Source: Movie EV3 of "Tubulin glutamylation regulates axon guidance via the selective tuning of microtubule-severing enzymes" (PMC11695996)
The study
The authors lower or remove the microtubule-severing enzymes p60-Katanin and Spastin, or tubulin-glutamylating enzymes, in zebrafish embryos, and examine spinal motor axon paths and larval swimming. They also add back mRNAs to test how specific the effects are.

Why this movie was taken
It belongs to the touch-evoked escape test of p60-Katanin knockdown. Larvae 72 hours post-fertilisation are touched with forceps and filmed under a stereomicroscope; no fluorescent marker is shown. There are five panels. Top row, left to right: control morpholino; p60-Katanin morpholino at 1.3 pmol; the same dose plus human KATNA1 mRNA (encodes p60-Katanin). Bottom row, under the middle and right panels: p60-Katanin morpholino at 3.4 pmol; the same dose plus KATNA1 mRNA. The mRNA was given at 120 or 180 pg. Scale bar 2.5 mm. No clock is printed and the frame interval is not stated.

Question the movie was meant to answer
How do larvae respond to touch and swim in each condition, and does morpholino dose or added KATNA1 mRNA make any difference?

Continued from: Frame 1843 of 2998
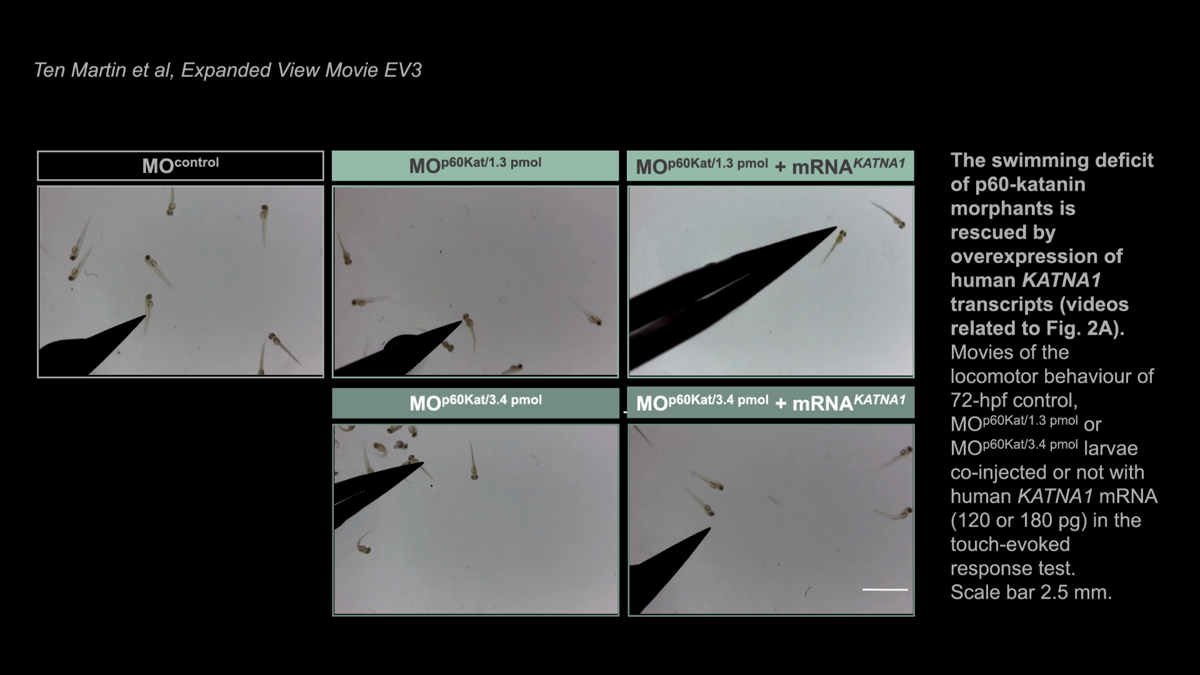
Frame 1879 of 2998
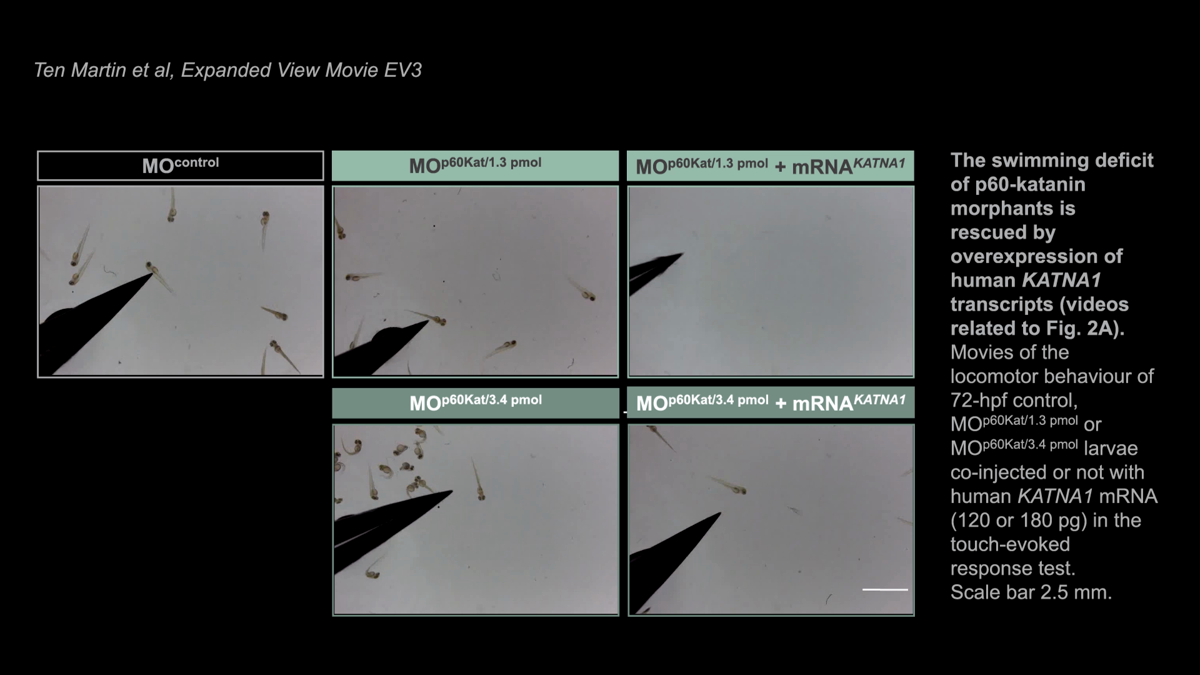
The touch-escape pathway now fires in the control larva that had been waiting at the forceps. It blurs and is gone within about six frames while neighbours hold position, so its delay was probably a high threshold or weak contact, not failed wiring.

KATNA1 larvae do the same at both doses. After 1.3 pmol, the touched larva blurs and disappears within about twelve frames, and its sibling stays. After 3.4 pmol, one larva sits at the tip, streaks away and leaves its companion behind. Such selective bursts fit restored sensory-to-motor transmission and thrust.

A new larva beside the control group is probably the escapee, resting about three body lengths away. The touched 1.3 pmol larva also leaves, perhaps settling a similar distance off near the forceps shaft. Stopping within the field is therefore no sign of a deficit at this dose.

Without mRNA at 3.4 pmol, no escape occurs: the probed larva stays near the shaft, and its straighter neighbour and curled siblings only drift together.

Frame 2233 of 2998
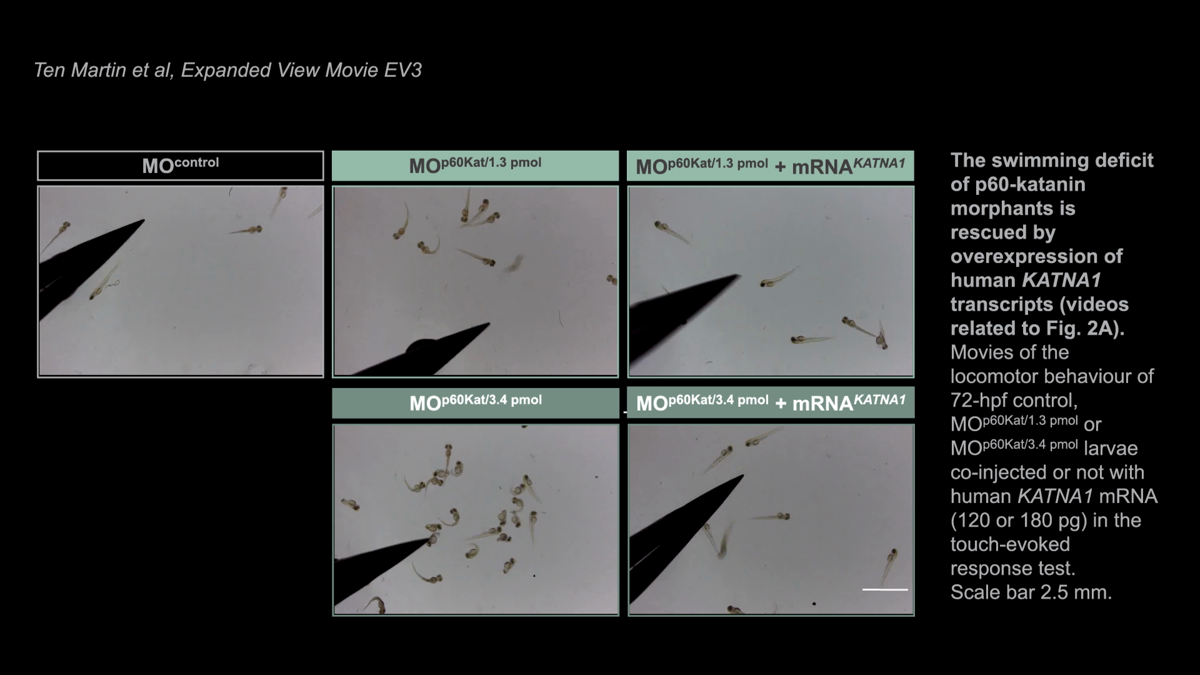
KATNA1 restores repeated escape at the lower morpholino dose. After 1.3 pmol plus KATNA1, the probed trio leaves one larva at a time, at least two as wavy streaks. The last holds position while both siblings go, and leaves only when the forceps reach it. This is the clearest evidence so far against dish drift, and it fits a pathway that fires mainly in the touched animal. At 3.4 pmol plus KATNA1, a larva beside the forceps is caught as a wavy streak while its siblings keep their spacing, consistent with alternating trunk bends.

Without mRNA at 3.4 pmol, the straighter larva streaks about two body lengths within ten frames of touch and rests facing another way; its later exit is only drift. A second fairly straight larva blurs repeatedly and gains about a body length. Curled larvae then probed shift or turn by less than that, and untouched ones keep their bent postures. Thrust is therefore present where the trunk is straight, while in curled animals body mechanics or uneven drive probably fail, not contraction.

At 1.3 pmol, one larva streaks near the forceps and another blurs beside its siblings, so fast beating survives, yet the curved one stays with its group. Touched control larvae leave the tip repeatedly.

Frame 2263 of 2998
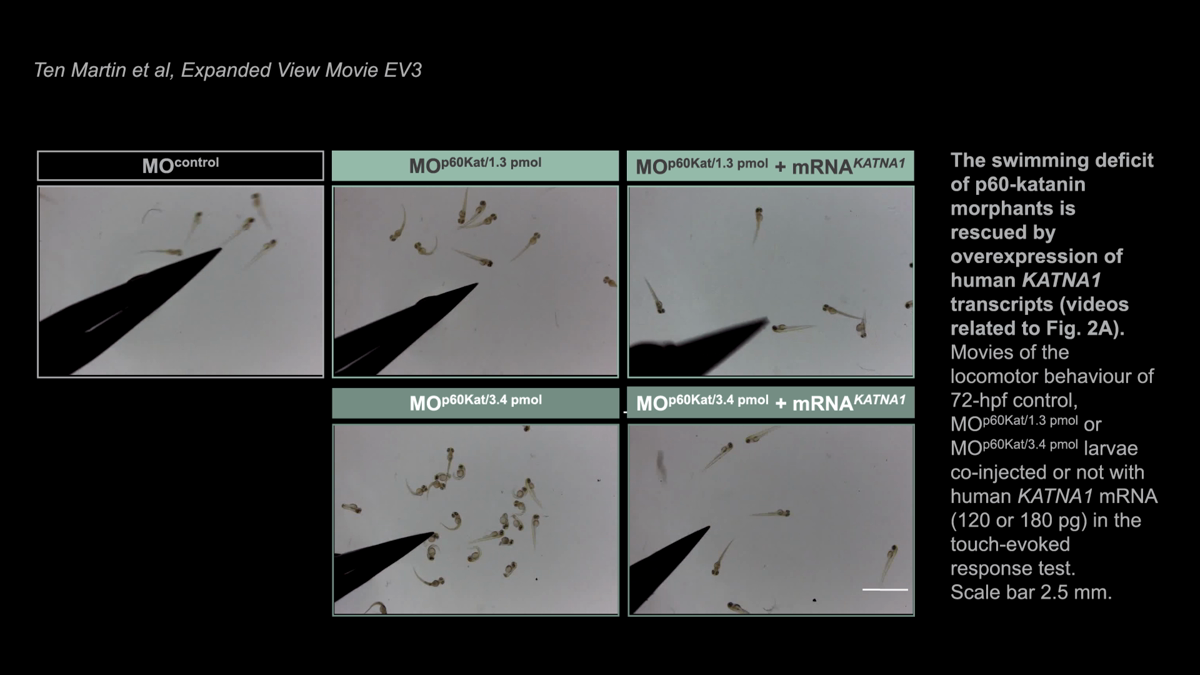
KATNA1 larvae at both doses again turn touch into rapid displacement. After 3.4 pmol plus KATNA1, one larva stays at the forceps tip for several frames, then appears as a faint streak about two body lengths away while its close companion holds position, so sensory drive and thrust are both working. After 1.3 pmol plus KATNA1, the touched larva bends and blurs, then settles one to two body lengths off. A sibling far from the tip blurs in the same frame and then disappears; where it goes is unclear. Untouched larvae can therefore respond as well, perhaps to moving water or vibration.

Without mRNA at 1.3 pmol, the blurred larva has stopped within about a body length and stays there, consistent with a fast but brief bout. At 3.4 pmol, the probed larva and curled siblings barely move. The control larvae shift together with the dish, so no escape can be scored there.

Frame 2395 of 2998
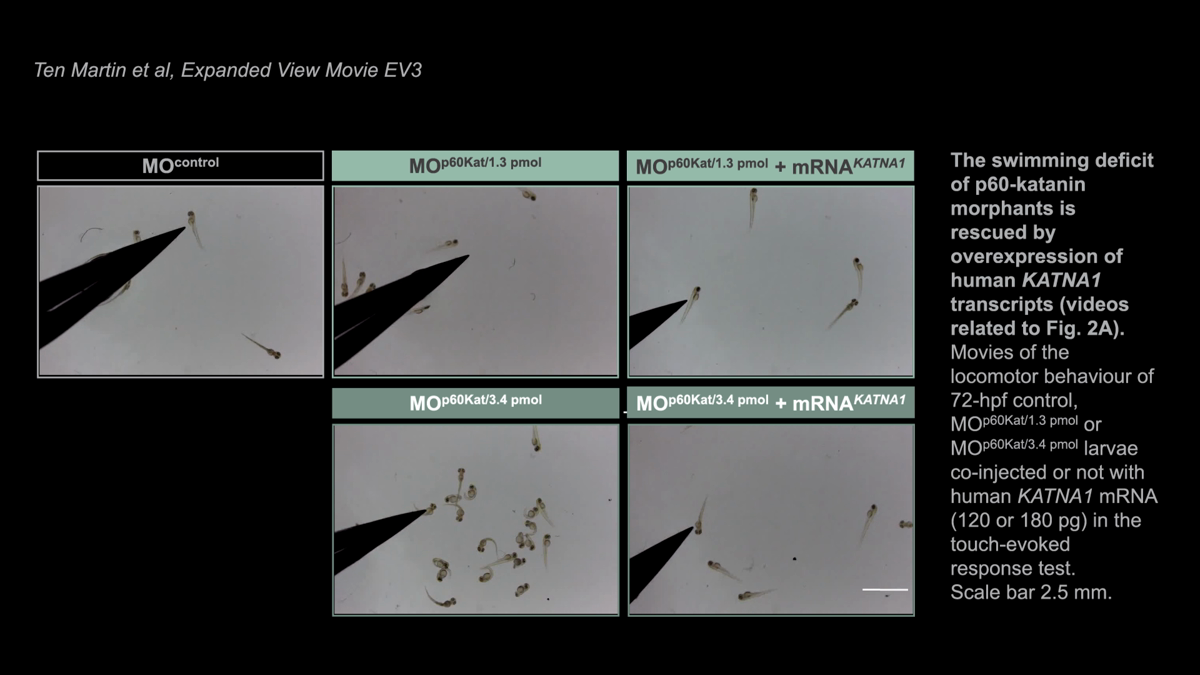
In severe p60-Katanin loss, the motor rhythm can run without producing travel. At 3.4 pmol, a curled larva touched by the forceps blurs in view after view for about 30 frames, continuing after the forceps move on, then rests still curled, no more than a body length away once dish drift is allowed for. Weak motor drive alone explains this animal poorly; a bent trunk or uneven drive to its two sides fits better. Its siblings barely move.

KATNA1 larvae convert touch into distance. After 1.3 pmol, one leaves the forceps and probably settles beside a sibling two to three body lengths off. After 3.4 pmol, a touched larva departs, and a faint streak beyond the tip is probably that animal.

Two control larvae escape in turn, one as a wavy streak, consistent with alternating bends. The other stops about three body lengths away. The touched 1.3 pmol larva also leaves and perhaps travels a similar distance, so short travel is not by itself a deficit at that dose.

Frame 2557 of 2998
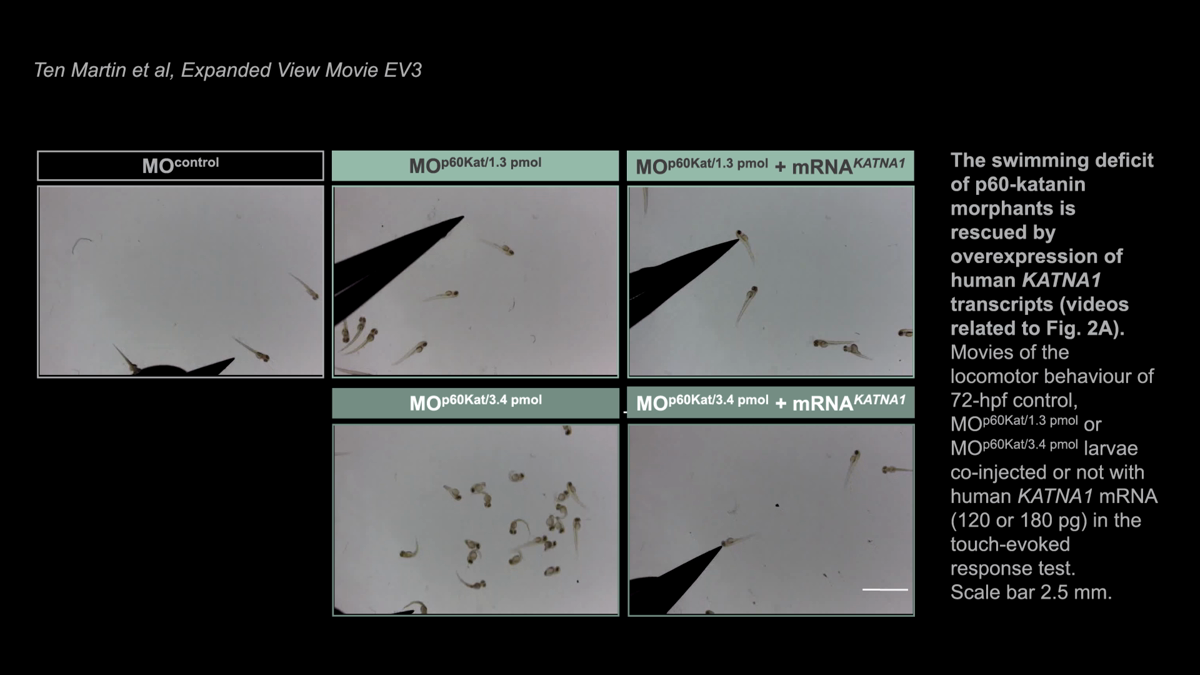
Even at the higher morpholino dose, a straight-bodied larva can swim, so severe p60-Katanin knockdown impairs animals unequally. At 3.4 pmol, the straightest member of the cluster moves one to two body lengths out; probed again at its tail, it is gone within about thirty frames while a distant sibling holds place. A curled larva touched next blurs and comes to rest still bent, less than a body length away; the other curled larvae keep their arrangement apart from dish drift. Residual p60-Katanin or better innervation may spare the straight animal, but its trunk would also improve thrust.

With KATNA1 at that dose, one larva leaves the tip and probably appears as a streak nearly two body lengths off; another follows while its neighbour stays. The 1.3 pmol rescue larva leaves too, but the next one only turns at the tip, possibly pushed.

Control larvae clear the forceps, one in a blur, and one probably crosses to the far edge. At 1.3 pmol a probed pair disperses, although the shaft may hide one.

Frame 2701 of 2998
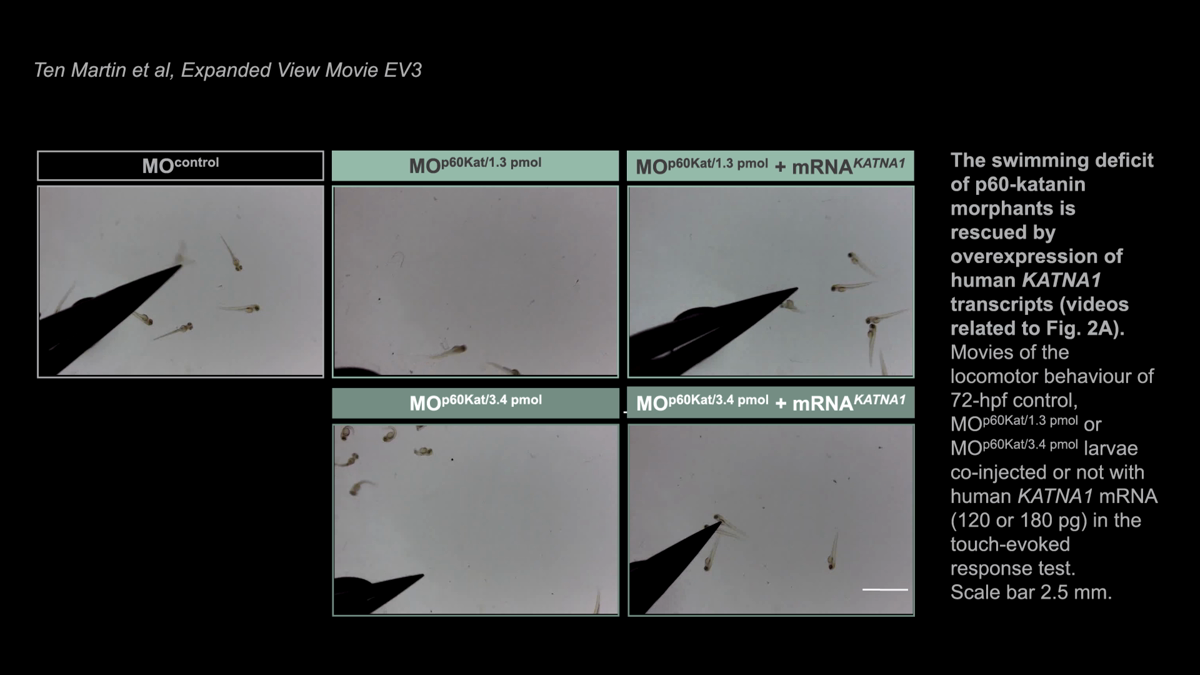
Even controls can take a moment to turn touch into escape, but once the pathway fires it does so in the touched animal. One control larva sits at the tip, then is gone within about 24 frames while five neighbours hold position; the next is reduced to a faint blur at the tip beside unmoving siblings, as expected of a very fast trunk bend.

KATNA1 restores the same pattern. At 3.4 pmol, a touched larva appears as a wavy streak, consistent with alternating trunk bends, and probably settles about two body lengths off. The trio approached afterwards has not yet dispersed. At 1.3 pmol, the touched larva leaves its siblings, and another streaks near the tip.

Without mRNA at 3.4 pmol, two curled larvae touched in turn each beat for more than 50 frames, turning over nearly the same spot, and the second is still moving after the forceps withdraw and the cluster drifts away. Sustained rhythm without travel again points to trunk shape or uneven drive more than weak drive. At 1.3 pmol, a larva beside the forceps swims nearly three body lengths in a continuous bout of about 25 frames, passing the shaft, so propulsion there is strong.

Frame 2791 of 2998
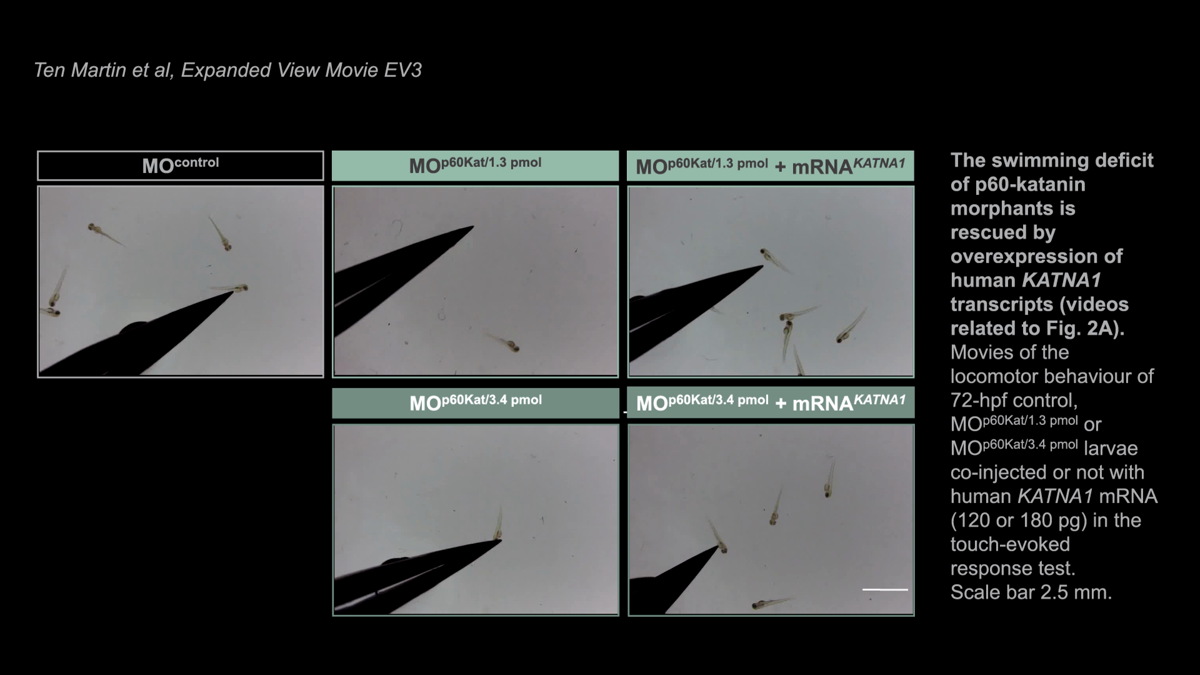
Severe p60-Katanin knockdown leaves larvae able to produce movement that turns the body without carrying it anywhere. At 3.4 pmol, the curled larva at the cluster's edge swings through about half a turn on nearly the same spot, still bent, then stops, while its siblings hold position. This is the end of the long bout that followed its touch, and with the forceps well away, pushing cannot explain it. Motor output therefore outlasts the stimulus by some 70 to 80 frames, and a bent trunk, or uneven drive to its two sides, converts it into rotation. A straighter larva then brought to the forceps has not left.

Touched controls escape in succession; one probably appears as a blur and settles two to three body lengths away. At 1.3 pmol, the probed larva leaves its unmoving companion, again showing substantial remaining function. With KATNA1 at that dose, a larva waits at the tip, then goes while siblings stay. In the 3.4 pmol rescue, the undecided trio bursts apart while a more distant untouched sibling barely moves, fitting restored propulsion, though identities are uncertain. The next touched larva remains.

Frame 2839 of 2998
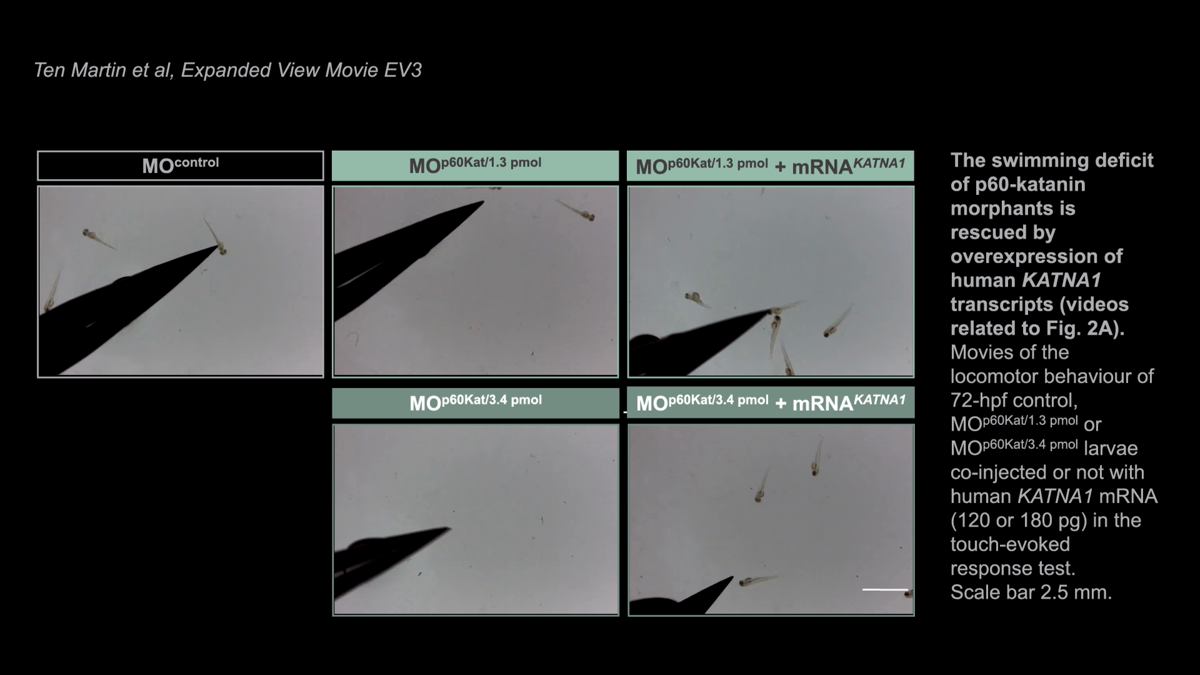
Even severe p60-Katanin knockdown can leave a complete touch-escape circuit. The straighter 3.4 pmol larva stays at the forceps tip for at least 32 frames, then is gone within eight. Its field barely shifts and the withdrawing forceps uncover nothing, so active swimming is the best explanation. Its straight trunk, better innervation or residual p60-Katanin could all have helped. No curled larva is tested here.

The same delay followed by sudden departure occurs in the 1.3 pmol rescue, where the touched larva leaves its unmoving siblings. The larva revealed afterwards was probably already there, partly hidden by the forceps. At 3.4 pmol plus KATNA1, the touched larva goes within eight frames while its siblings keep their spacing; the next has not left. A control larva waits too, then appears as a wavy blur, consistent with alternating trunk bends, and pauses about two body lengths away. Waiting alone therefore does not separate the conditions.

At 1.3 pmol, dish drift explains larvae leaving and entering view, so no escape can be scored.

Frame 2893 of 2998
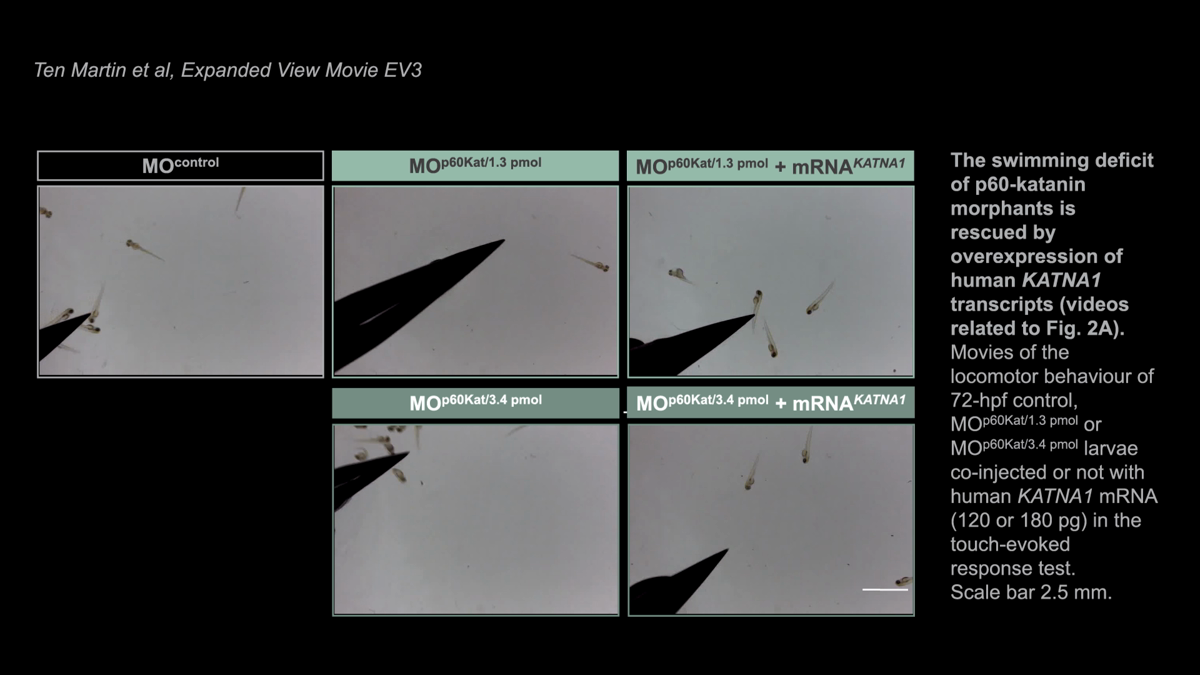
Touch now drives rapid escapes in every group tested, including larvae given 1.3 pmol without mRNA. There, a larva carried in by dish drift reaches the forceps tip, then is gone within about nine frames while its companion holds place. This low-dose larva therefore has working touch sensing and enough motor output to leave, again showing how unevenly this dose impairs siblings.

KATNA1 larvae match it. After 3.4 pmol, the larva that had been waiting departs, and a wavy streak about three body lengths off, with the pair's spacing unchanged, is consistent with strong alternating trunk bends. After 1.3 pmol, the touched larva leaves its siblings and is probably the faint streak across the field; the next has not yet left.

A control larva also quits the tip as a wavy streak appears just beyond it. Another control had streaked past shortly before, apparently untouched, but it now rests at the field edge, so the later streak is most likely the touched animal.

At 3.4 pmol without mRNA, the curled cluster is only brought back into view and contacted, so no response can be judged.

